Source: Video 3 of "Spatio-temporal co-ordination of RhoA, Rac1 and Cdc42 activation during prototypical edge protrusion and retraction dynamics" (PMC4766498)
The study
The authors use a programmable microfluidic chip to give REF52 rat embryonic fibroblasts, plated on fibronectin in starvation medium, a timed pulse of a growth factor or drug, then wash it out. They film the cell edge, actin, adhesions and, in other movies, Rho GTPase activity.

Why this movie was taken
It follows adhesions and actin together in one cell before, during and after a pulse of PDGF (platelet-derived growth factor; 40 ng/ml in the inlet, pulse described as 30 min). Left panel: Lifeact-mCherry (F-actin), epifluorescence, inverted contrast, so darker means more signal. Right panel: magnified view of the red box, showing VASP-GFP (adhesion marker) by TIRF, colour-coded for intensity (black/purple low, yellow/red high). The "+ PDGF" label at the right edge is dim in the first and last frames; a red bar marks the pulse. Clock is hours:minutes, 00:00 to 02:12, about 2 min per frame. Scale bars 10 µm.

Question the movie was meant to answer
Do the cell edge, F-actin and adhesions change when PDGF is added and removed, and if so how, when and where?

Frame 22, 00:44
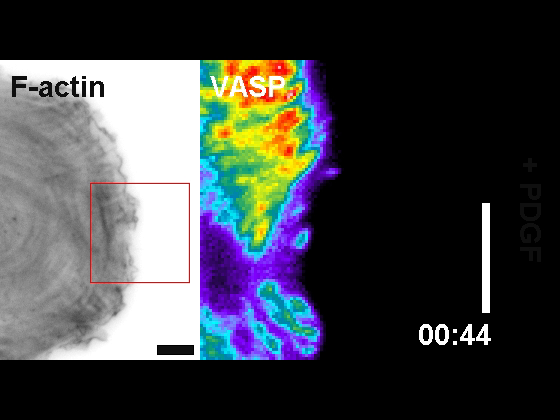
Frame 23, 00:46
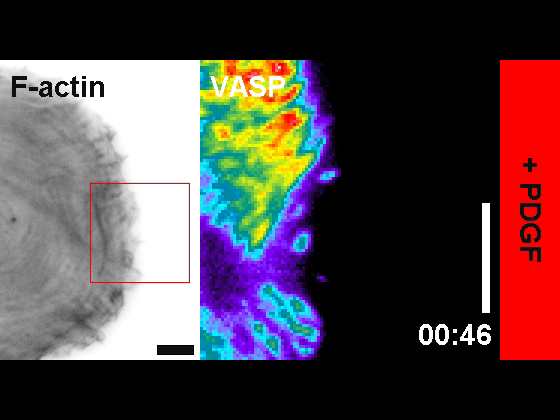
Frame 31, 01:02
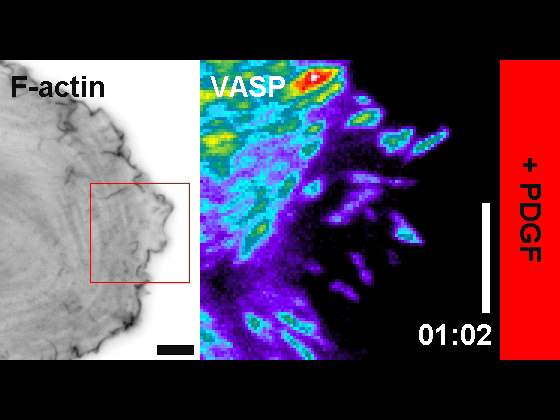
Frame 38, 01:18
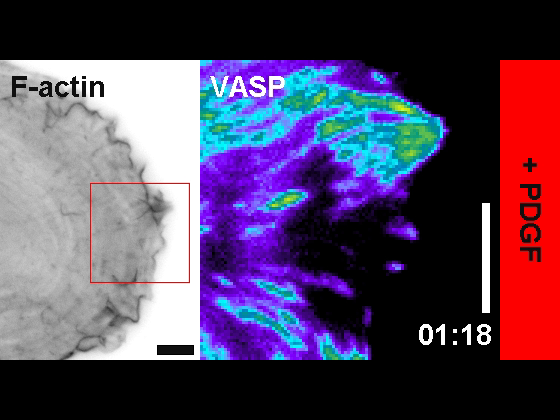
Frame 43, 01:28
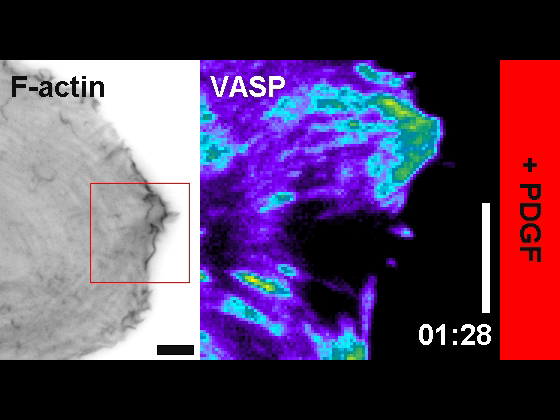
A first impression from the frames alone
New protrusion stands on discrete VASP islands, while the diffuse VASP footprint stays near the old margin and fills in late, sector by sector. Seen: during baseline creeping, diffuse VASP signal reaches the edge. From 00:52 to 01:06 the actin edge moves up to about 10 µm ahead, but diffuse TIRF signal still ends near the old margin and new adhesions appear as islands on near-background area. The sector behind the tip then gains diffuse signal by 01:12-01:18, while the sector beside the notch does not. Inference: PDGF may drive out a sheet that is lifted, or very thin and poor in VASP, touching down at points and later zippering onto fibronectin. That makes protrusion and close apposition two separable steps.

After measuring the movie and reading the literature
New cell edge outruns its adhesion-protein footprint
In the one cell filmed, a PDGF-driven edge advanced over scattered VASP spots while the even VASP signal filled in minutes later behind the tip and 40-70 minutes later beside it; whether the new sheet was lifted or just poor in VASP was not tested.

The test that would decide the mechanism, a membrane or height measurement under the new edge, cannot be run on these data. What follows is one edge region of the single cell filmed with VASP under PDGF.

At rest the VASP footprint is flush with the actin edge: 92-100% of the near-edge band is covered, and slow creep is filled with a median delay of -2 min. PDGF breaks this. In frames 25-32 the actin edge leads the connected VASP area by a median of 4-7 um and up to about 11 um, while up to eight separate VASP islands appear in between. The first reader's observation is right.

Fill is local. Behind the tip the median level rises from 0 to 57 between frames 27 and 36. Beside the notch it stays at zero until after washout, 40-70 min after actin arrived. The middle sector goes against tidy zippering: it gains VASP, loses it to 11-17% coverage, and regains it.

Black is partly a display floor. Inside the outline, away from visible signal, 2.1% of pixels exceed it and none of 176,084 do outside; that fraction follows the brightness of the old footprint (rho 0.77). VASP there is low, not absent.

Is the sheet lifted? Untested. Gap actin is about 0.9 of that in filled new areas and dark folds cross the region, which fits a ruffling sheet. The Y-27632 cell looks 95-100% covered, but when I matched its floor to the PDGF movie, coverage was 42-70% in its first three frames and 74-94% afterwards, against 19-53% under PDGF. The difference is real in these two cells but one of degree. A close sheet lacking VASP-binding structures, filling as adhesions mature, explains the data about as well; the old footprint also dims during the pulse.

The source paper prints the pattern in Fig. 2A, outlines included, and describes immobile focal complexes maturing during stalling; I found no mention of the diffuse lag or its sectors. PMC2535565 already shows adhesions forming within the lamellipodium with the lamella catching up, and PMC4167701 ruffling where anchoring is weak. What remains is a timed example of a known kind, worth a membrane marker with interference reflection.

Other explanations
(A) Closely apposed sheet poor in VASP or in VASP-binding ventral actin and small adhesions; fill-in is adhesion assembly and maturation. For: the paper describes focal complexes maturing in stalling; the filled area looks streaky by eye; the old-footprint median also falls, 54 to about 25-30, during the pulse. Against: the tip's 10th percentile also rises, though adhesion haze could do that. About 0.4.
(B) Sheet too thin to hold much cytosolic VASP. For: simple, and early Y-27632 protrusion also looks sparse at a matched floor. Against: gap actin is near that of filled areas, but this is weak evidence on thickness. About 0.1.
(C) Display floor mainly. For: scale 1.00-5.83 here against 1-60 in the Y-27632 cell; sub-floor signal in the gap; matching floors cut the contrast. Against: PDGF coverage (19-53%) stays below the settled Y-27632 value (74-94%) at matched floor (assumes a linear, background-subtracted scale), and baseline in the same movie and scale has no gap. About 0.07.
(D) Focus, illumination, bleaching or registration. Frame-to-frame dimming of up to about 35% does exist. Against: it is not regional, the notch later fills, and the authors' own outlines agree. About 0.03.

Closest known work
Nearest: PMC2535565 (opened, passages). In spreading fibroblasts including REF-52, new adhesions form within the lamellipodium ahead of the lamella, with ruffling at new sites, and the lamella boundary then advances. Same: sheet first, spots next, lamella catching up. Differs: spreading rather than PDGF, paxillin rather than VASP, flow rather than TIRF footprint. It cites Rinnerthaler, Geiger and Small 1988 on membrane ruffles in contact formation, not opened.
PMC4167701 (opened, passages): REF52 beta3-integrin-GFP cells; poorly anchored lamellipodia ruffle, adhesions locally suppress ruffling; interference reflection shows local tight contacts. Differs: filopodial adhesions, no PDGF, no VASP fill time.
PMC4766498 (source, opened): same cell and islands. PMC7407199 and PMC8266394 (opened, passages): no match in those passages.
Left as new: only the measured delay of the diffuse VASP footprint and its sector pattern, in one cell.

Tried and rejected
Tested misregistration, dimming, display floor and low actin in the gap. Rejected 'empty gap'. Withdrew my earlier claim that Y-27632 protrusion is filled at once: at a matched floor it begins 42-70% covered. Withdrew simple zippering, since the middle sector loses VASP again. No absolute gap brightness, because the display is clipped. Ten literature searches, some off target; no paper found measuring a PDGF-induced lag of diffuse TIRF signal; older interference reflection work is probably under-represented.

